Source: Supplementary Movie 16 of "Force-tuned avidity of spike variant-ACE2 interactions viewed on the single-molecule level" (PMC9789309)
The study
The authors use high-speed atomic force microscopy (AFM), single-molecule force measurements and simulations to compare Spike proteins of the Wuhan-1 reference strain, a glycan-site mutant, and the Delta and Omicron (B.1.1.529) variants.

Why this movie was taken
It belongs to a set (Movies 14-19) of Delta and Omicron Spike trimers. The caption does not say which variant this is; Delta is likely from the order, but unsure. Purified Spike made in HEK cells lies on mica in buffer; there are no cells. Nothing is fluorescent: in AFM, brighter colour normally means greater height. Left: the AFM movie. Right: the same movie with tracking marks. Cyan, green and red most likely mark the three receptor-binding domains (RBDs), tracked by hand, with lines for their paths; the dark dot is probably the molecule's centre. Movies were drift-corrected, so black borders may appear. The clock runs from 0 to 77.036 s, about 0.37 s per frame. Scale bar 20 nm.

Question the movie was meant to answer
How, if at all, do the parts of a single variant Spike trimer change position over time?

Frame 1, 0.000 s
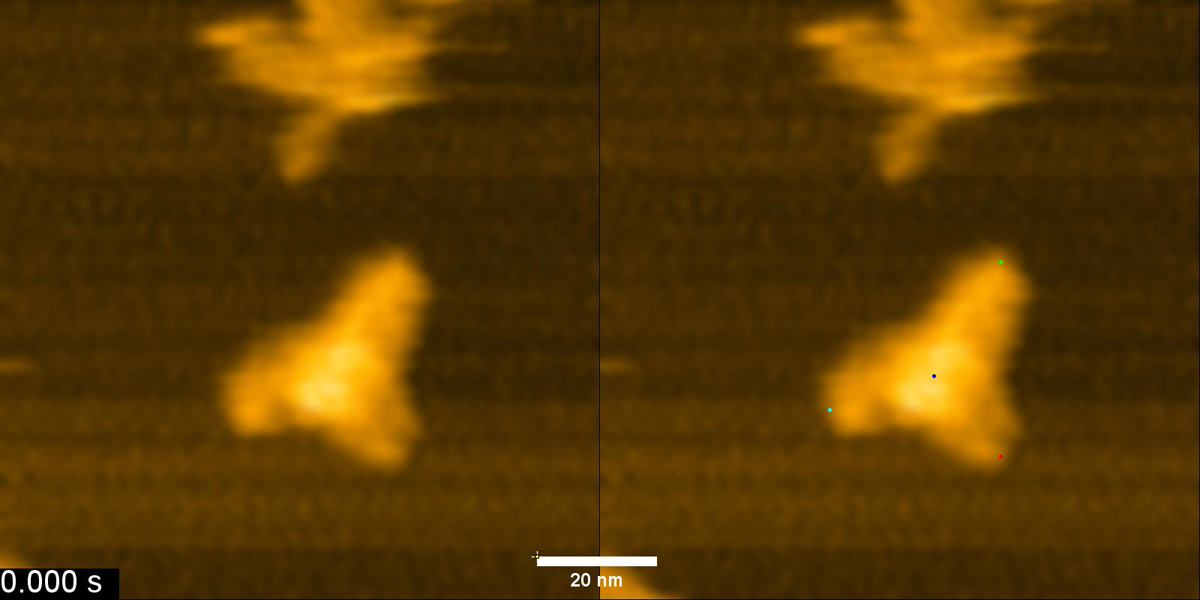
The system is a single SARS-CoV-2 Spike trimer, probably Delta, adsorbed to mica without a membrane or receptor. Each of its three protomers carries an S1 region, with an N-terminal domain and a receptor-binding domain (RBD), around a central S2 fusion core. From structural work, RBDs hinge between a "down" position packed on the trimer top and an "up" position that exposes the ACE2-binding surface. On a virus, this flexibility helps Spike find ACE2, and receptor binding then favours the changes that lead to fusion. The experiment asks how far these parts move on their own, driven by thermal motion, over about 77 s.

At the start the trimer is open and asymmetric: three lobes spread from a tallest central region, and their marked tips lie roughly 18, 18 and 22 nm from the centre. An RBD is only about 5 nm long, so each arm probably includes more of S1, broadened by the AFM tip and perhaps splayed by mica. The arms are therefore not proof of RBDs "up", and one image cannot separate a flexible pose from one fixed by adsorption. The neighbouring material is streaked along the scan lines, so it is probably loosely held and moving during the scan, while this trimer's smooth outline suggests firmer attachment.

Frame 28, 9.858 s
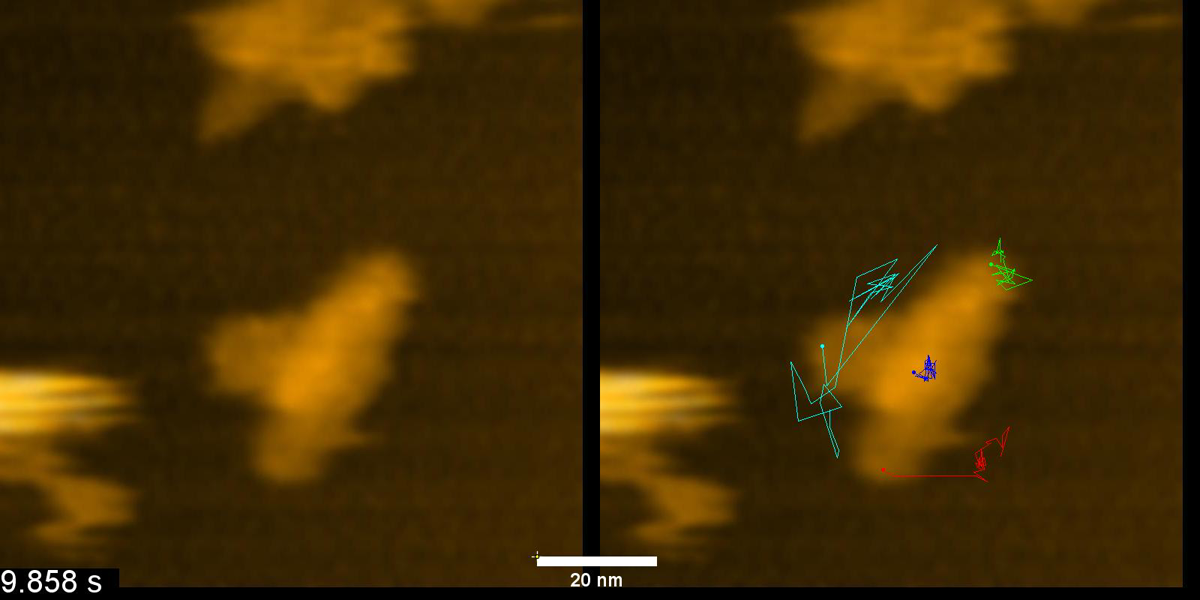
The trimer stays anchored while its arms move independently, so the splayed pose at the start was not fixed by adsorption. The arm tracked in cyan stays on its starting side for about 4 s but wanders there by up to 16 nm, then swings some 25-30 nm up beside the green-marked arm by 5 s. It shifts about within that region until 9.1 s, when its tip comes closest to the green-marked arm, then returns roughly 30 nm to its original side by 9.5 s. The red-marked arm moves only a few nanometres until that same frame interval, when its tip jumps about 15 nm to a new site. At 9.1 s low, streaked material already reaches out beneath the core while a small fragment remains at the red-marked arm's old site, so this arm was probably caught mid-move.

Confined wandering between abrupt, larger swings suggests that each arm pivots on a flexible connection and touches mica weakly until thermal motion frees it. Such distances exceed an RBD hinge movement, so probably more of S1 swings. The red arm's jump runs along the scan line, so a push from the tip is possible, and two arms moving in the same frame interval could share one disturbance. The cyan arm's first swing is mainly across the lines, which fits simple dragging less well. The firm attachment suggested earlier applies to the core, not every arm.

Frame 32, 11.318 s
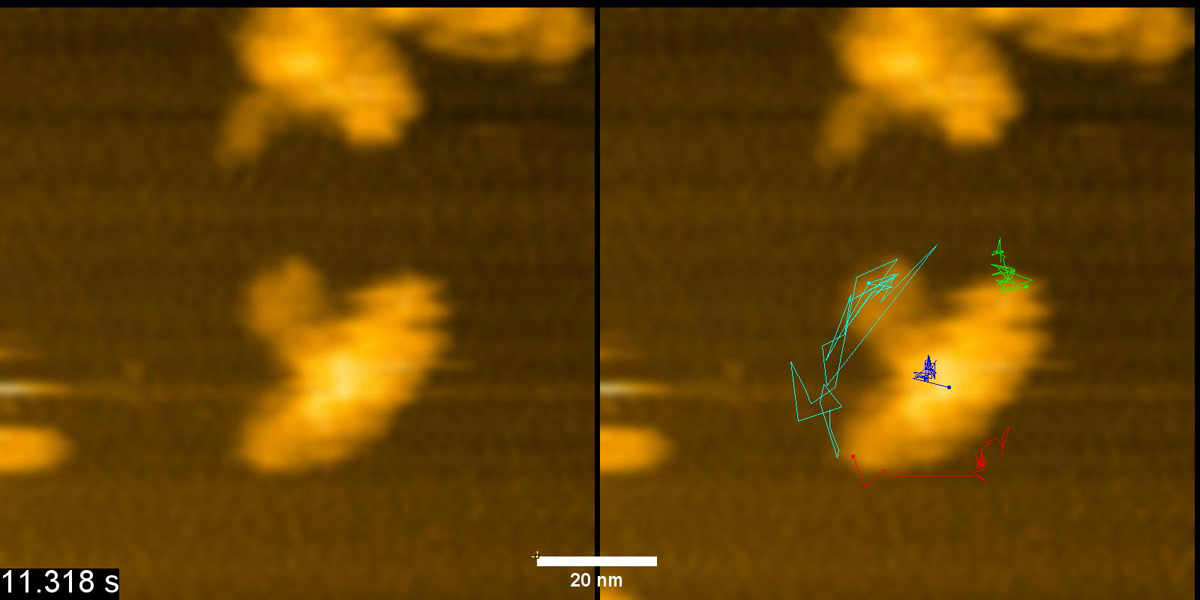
The cyan-tracked arm is now moving back and forth between the same two regions instead of settling. It swings about 10 nm toward the green-marked arm by 10.6 s, falls back by 10.95 s, then moves about 15 nm to where it lay between 5 and 9 s. Ragged edges along the scan lines at 10.95 s suggest it was moving while being scanned. Now it lies as a lower, separate lobe joined to the core by a narrow neck, which supports a flexible connection within S1. Returning to the same regions suggests that its tether limits its reach, or that it finds the same sticky patches of mica.

The red-marked arm has stayed near its new site for almost 2 s, so its jump was more than a single-frame flicker, though a tip push remains possible. The last 6 nm shift of the centre is mostly a change in how the frames were aligned, because the neighbouring protein shifts with it.

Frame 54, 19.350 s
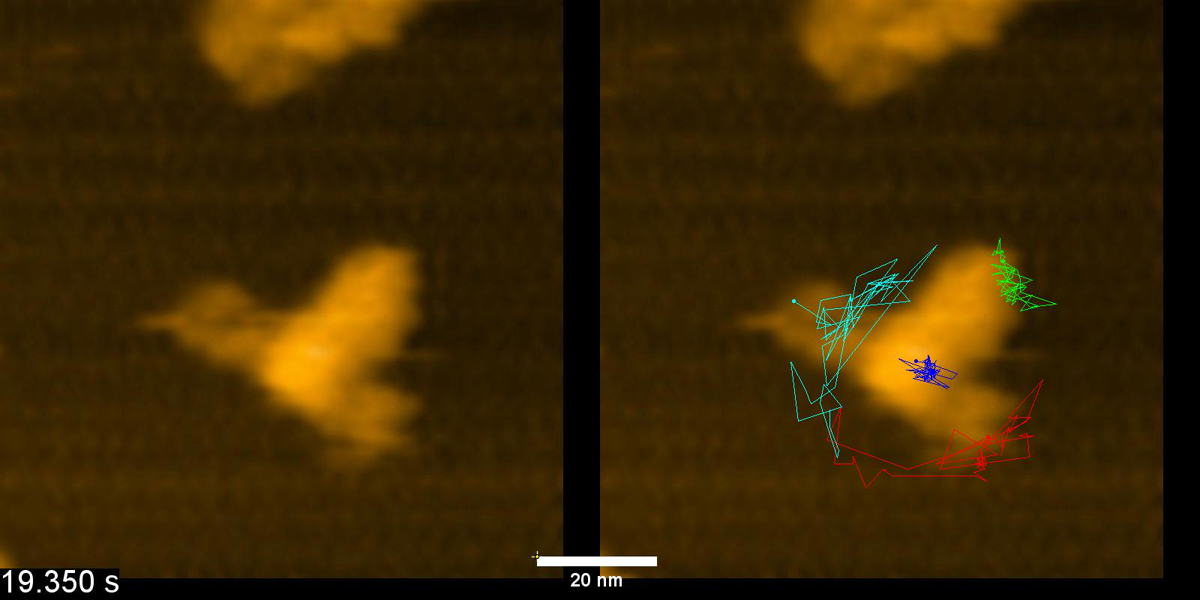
The red-tracked arm now takes over as the mobile one. It leaves the site it had held since about 9.5 s and, between 12.8 and 13.9 s, sweeps about 30 nm back to its original side, so its earlier jump was reversible. The trimer looks compact at 13.9-15.3 s, so the arm's identity through this passage rests on hand tracking. By 16.4 s it reappears as a lower lobe beside the core. At 17.5 s only a small, apparently separate piece of it is imaged, but one frame later it is a whole lobe joined beneath the core, about 10 nm away, so it was probably moving mid-scan rather than detached. By 19.4 s it has swung back. Like the cyan-tracked arm, it probably pivots on a flexible connection.

The cyan-tracked arm stays close to the core until 17.9 s, then reaches outward as a low lobe that thins by 19.4 s. Its streaked tip suggests loose contact with mica, or dragging by the AFM tip. The green-marked arm keeps its direction, so mobility remains unequal among nominally identical protomers, probably because each meets the surface differently.

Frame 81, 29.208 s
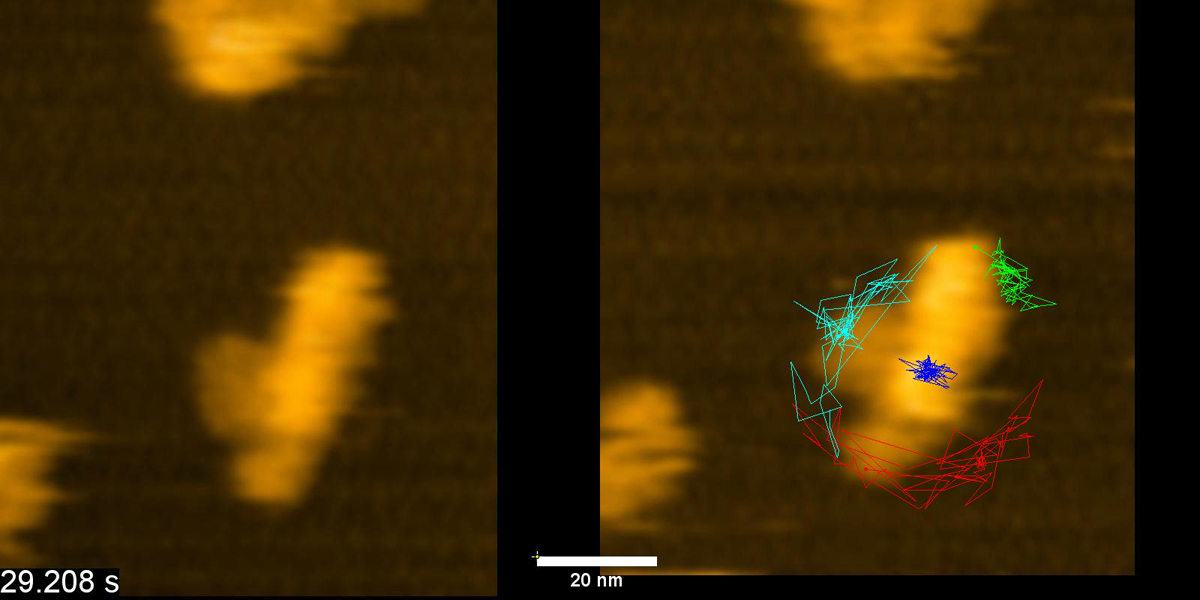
The red-marked arm keeps swinging around an anchored core while its cyan-marked partner settles. The cyan-marked arm draws back from its outstretched pose within one frame, by 19.7 s, then mostly stays beside the core as a low, rounded lobe, standing out briefly near 21.9 s. The red-marked arm swings roughly 25 nm toward it by 22.6 s, where the two lobes crowd together and the red-marked tip then reaches out past its partner, so telling them apart depends on hand tracking. By 24.1 s it is back beneath the core, by 24.8 s it has swung on to the opposite side as a low lobe on a thin neck, and by 28.1 s it has recrossed to the cyan-marked side. Its tip path now forms a broad arc partly around the core, as expected for a tethered arm pivoting within S1. Its apparent near-detachment at 24.1 and 27.7 s coincides with streaks along the scan line, so it probably moved mid-scan rather than separated.

The two mobile arms have now exchanged roles, which argues against one being permanently stuck. The green-marked arm remains a tall ridge continuous with the core. Unequal surface contact could explain this, but if the trimer lies tilted, the ridge might include S2; height alone cannot decide.

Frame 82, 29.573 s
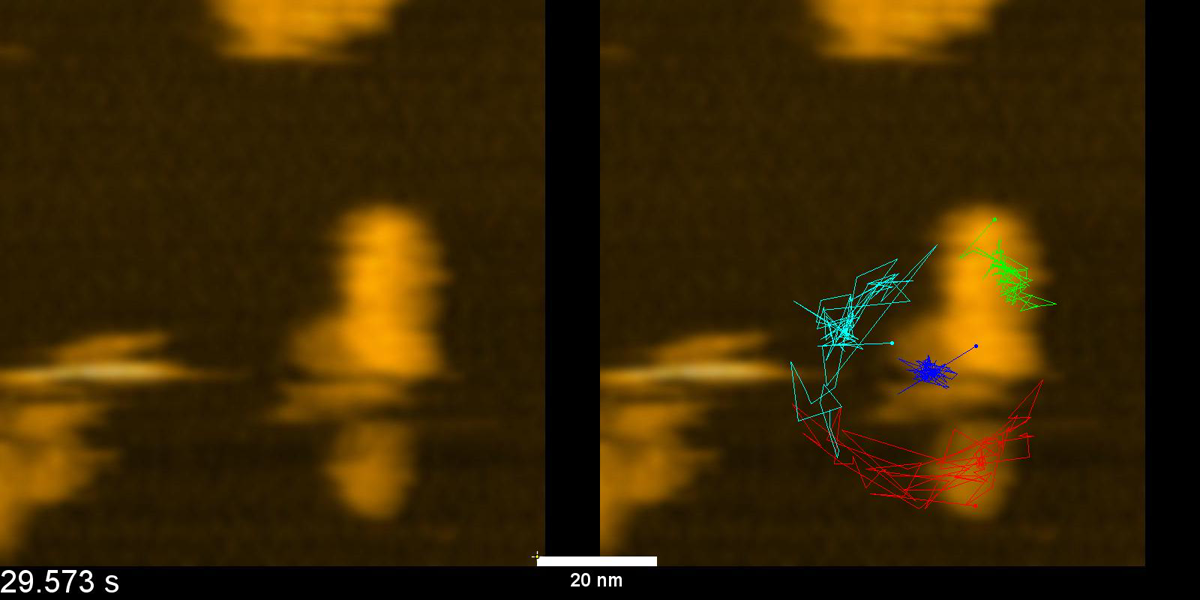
The core now shifts and turns while the green-marked ridge stays nearly in place, so the core is less firmly anchored than I suggested. The ridge swings about 20° more upright and the core moves some 3-5 nm relative to the neighbouring protein, with the cyan-marked arm still a low shoulder against it. The displayed jump of about 9 nm or more is larger because the alignment of the frames adds roughly 8 nm along the scan line. The most likely reading is that the core briefly lost its grip on mica and pivoted about the better-held ridge.

The red-marked lobe lies beyond an apparent gap, about 9 nm farther along the scan line once the alignment shift is removed. The gap is probably not dissociation: the core ends abruptly, and the next few lines are offset sideways, as expected if the molecule moved mid-scan. A neighbouring protein is smeared at nearly the same lines, so a tip push or brief tracking error may have contributed. This single jump is weak evidence for spontaneous motion.

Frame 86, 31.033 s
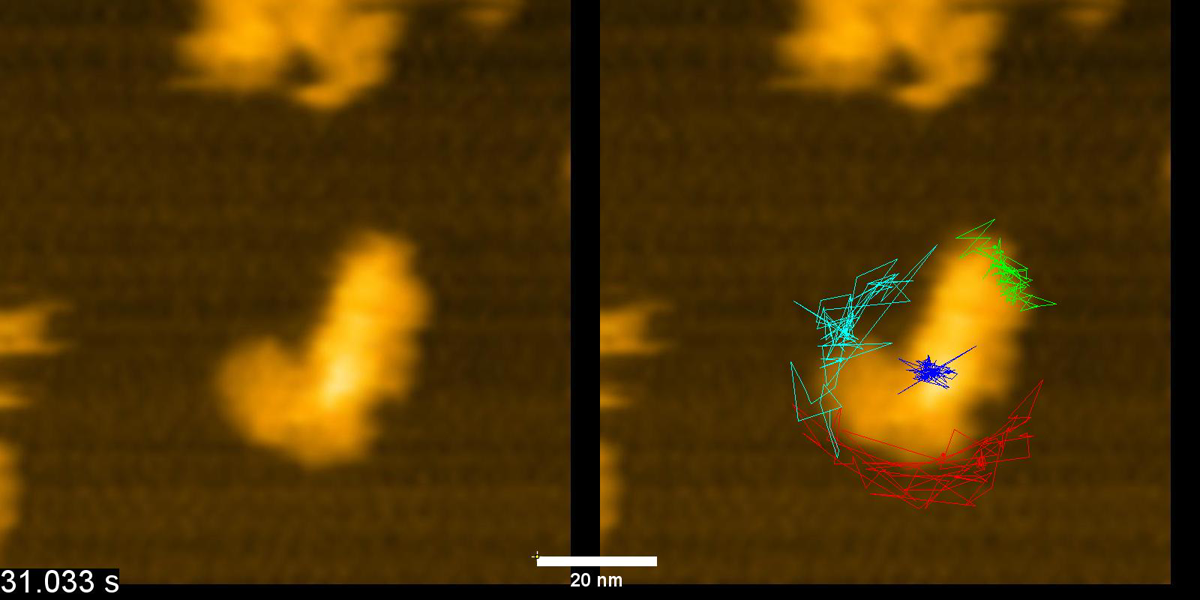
The trimer regains its grip near its original site and is visibly one molecule again, so the gap at 29.573 s was not dissociation. By 29.938 s the red-marked lobe rejoins the core, and the tracked centre returns about 8 nm to its earlier cluster. The core's jump was therefore a brief slip, or a mid-scan disturbance, rather than a lasting slide.

The two mobile arms then crowd together beside the core. The cyan-marked arm moves outward from its tucked position, while the red-marked arm swings toward it. At 30.668 s a shallow cleft still separates them; the tracked panel repeats the 29.573 s image then, so the apparent gap there is not a second separation. By 31.033 s they form one low, hooked foot, where hand tracking alone decides which is which. They probably just meet where their tethered ranges overlap; merged outlines do not show binding.

The green-marked ridge stays tall and continuous with the core, leaning again toward its usual direction, which supports a stiffer or better-held part.

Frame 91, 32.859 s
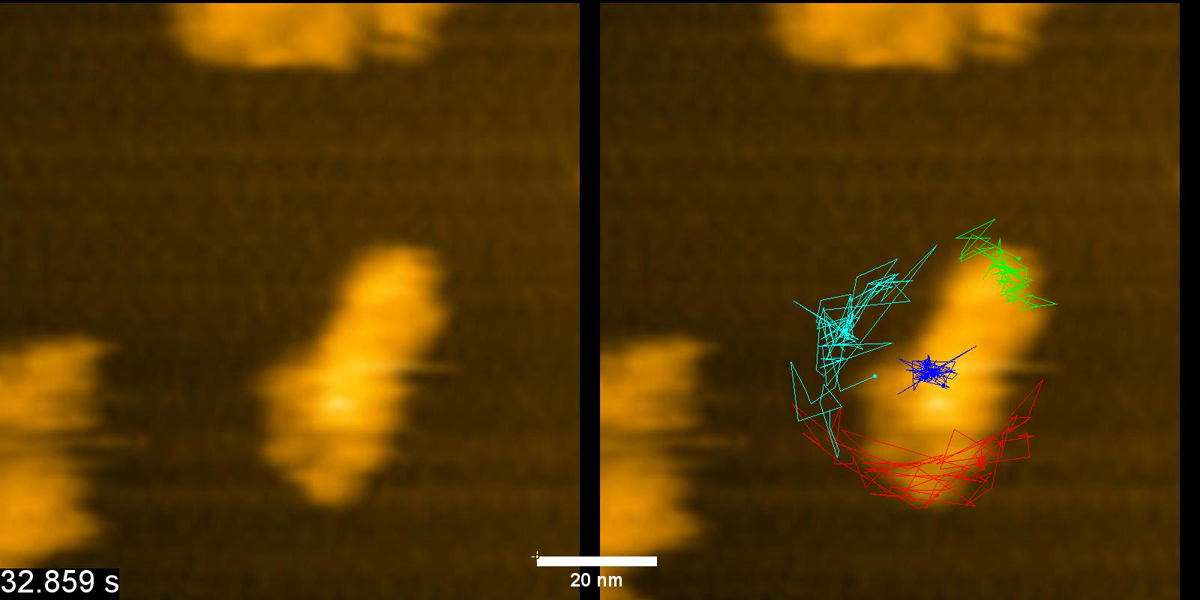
The two mobile arms separate again within one frame of the merged foot, which supports a chance crowding of tethered lobes rather than stable binding. By 31.399 s the cyan-marked arm forms a shoulder beside the core and the red-marked arm a distinct lobe beneath it. Both stay mobile: the cyan-marked arm swings several nanometres toward the green-marked ridge by 32.129 s, while the red-marked arm reaches farther from the core.

At 32.494 s the cyan-marked arm is captured only as a thin outward streak along a few scan lines. Since an image is built line by line over about 0.37 s, the arm was probably there for only tens of milliseconds. Thermal flicker or a brief tip push could both explain it, so some motion is faster than the frame rate and the tracks probably miss it. By 32.859 s this arm lies tucked against the core and the red-marked arm has drawn closer, making the trimer compact.

The green-marked ridge remains tall and only tilts slightly, so unequal mobility persists.

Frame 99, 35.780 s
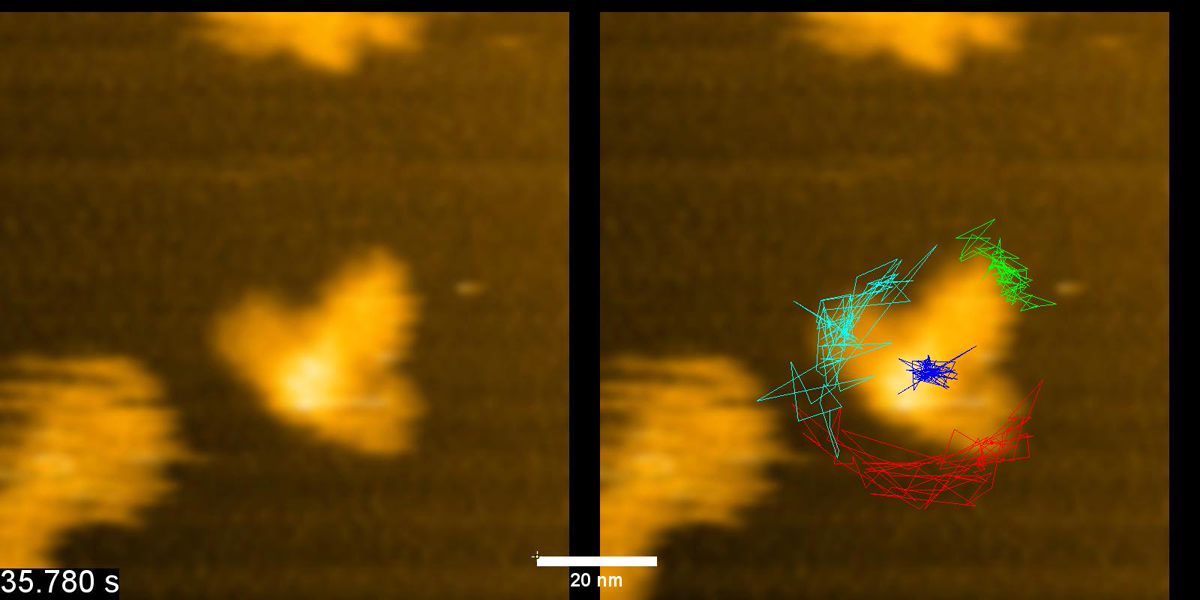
The trimer opens from its compact pose into a three-armed one as both mobile arms swing out almost together. At 33.224 s the cyan-tracked arm reaches about 27 nm from the centre as a low lobe on a thin neck, roughly 15 nm beyond its tucked position one frame earlier. This lobe spans many scan lines, so it is a real extended pose, unlike the earlier streak, and the narrow neck again suggests a flexible, perhaps partly stretched, connection within S1. It points along the scan line, so tip dragging could have helped.

By 33.954 s the arm has retracted and pivoted to the region it has visited most. It leans toward the green-marked ridge at 34.684 s and is back by 35.415 s, probably because tether limits and weak mica contacts make this region favourable. Meanwhile the red-marked arm swings to the far end of its arc by 33.224 s and largely stays there. The core and green-marked ridge hold their positions, so anchoring persists.

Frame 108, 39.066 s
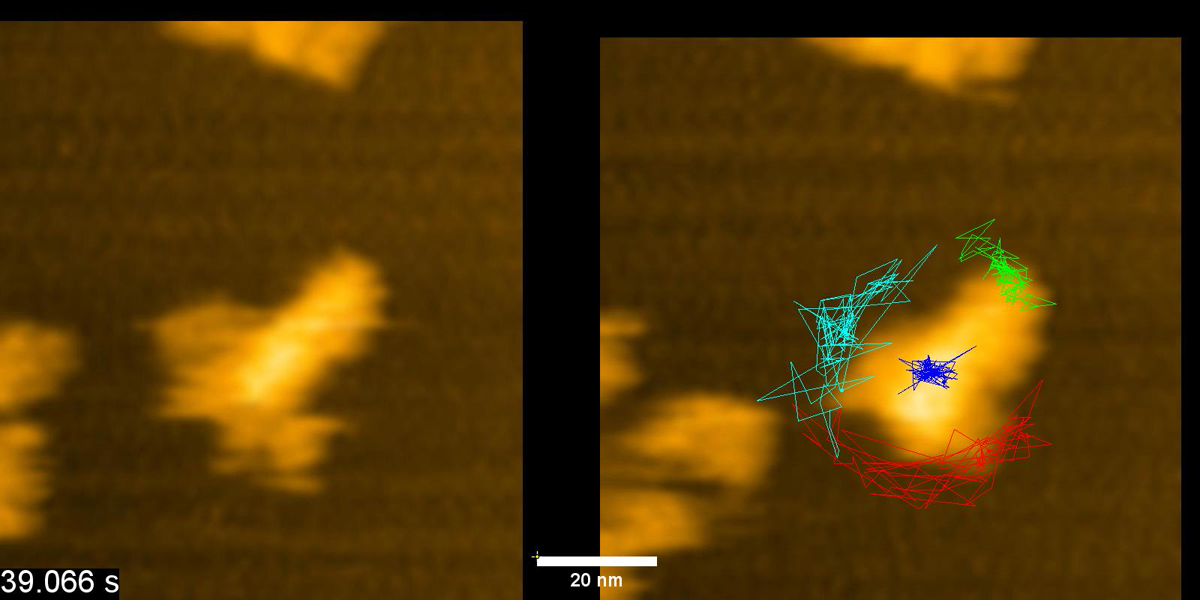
Both mobile arms keep exploring their tethered ranges, and the red-marked arm now leaves the far end of its arc. The cyan-marked arm goes from a low lobe on a neck at 36.510 s, to tucked against the core at 36.875 s, to outstretched at 37.240 s, then draws in and leans toward the green-marked ridge by 38.701 s. Such quick reversals, without a long dwell, suggest weak contact with mica. The red-marked arm holds its site until at least 37.970 s, then swings roughly 20 nm in two frames to beneath the core by 38.701 s.

At 39.066 s both arms are low and ragged along the scan lines, so they were probably moving, or being nudged by the tip, mid-scan. The tracked panel shows a different, more compact image then, so it is no guide to this pose. The molecule's overall shift is shared by the neighbouring protein, so it is not core slippage.

Between the two low arms, core and green-marked ridge form one straight, tall rod. This modestly favours the earlier idea that the ridge includes S2, but cannot prove it.

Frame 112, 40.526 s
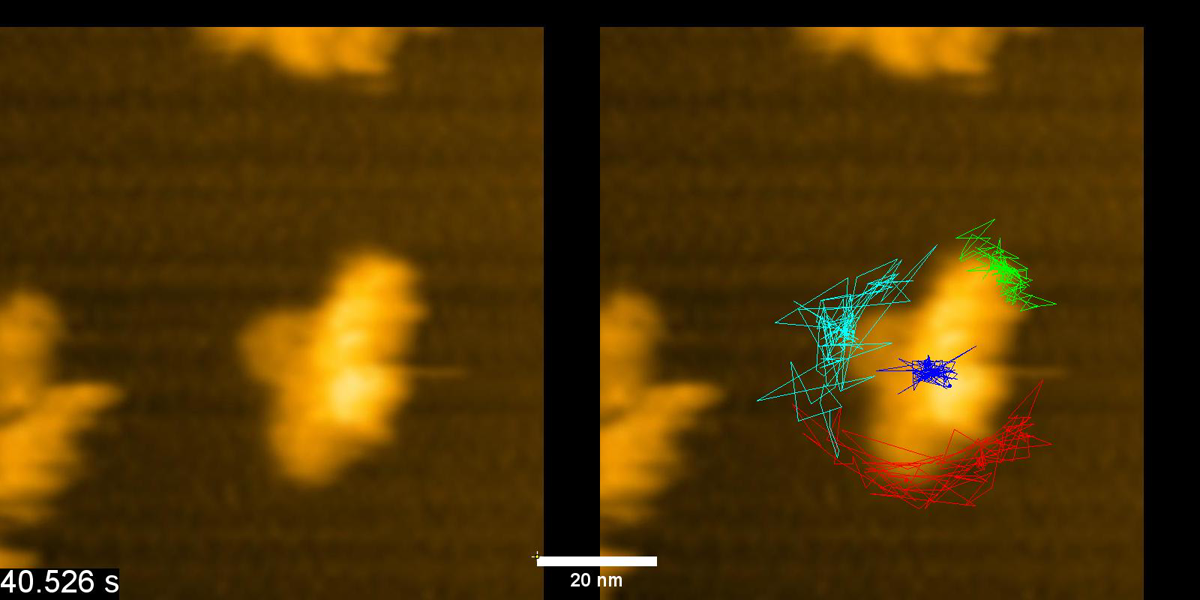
The trimer settles into a more compact pose as both mobile arms draw in, and the cyan-marked arm now dwells instead of reversing quickly. By 39.431 s this arm has regained its clear, rounded outline in its most-visited region, where it shifts only a few nanometres, probably held by a weak mica contact that its tether can reach. The red-marked arm stays livelier: a smooth lobe beneath the core at 39.796 s, it swings roughly 10 nm by 40.161 s, joined through a smeared neck, then tucks against the core by 40.526 s. This again suggests a flexible connection within S1.

The core and green-marked ridge remain one tall rod but stand about 30° more upright, and relative to the neighbouring protein the core has moved about 5 nm and the ridge about 3 nm. The two therefore probably pivot together with a small slip on mica, away from the cyan-marked side; drift during the scan could skew the angle. A thin streak leaves the tallest core region at 39.431 and 40.526 s while all three arms are accounted for. It is probably the AFM tip recovering slowly, which weakens my reading of the 32.494 s streak as a briefly extended arm.

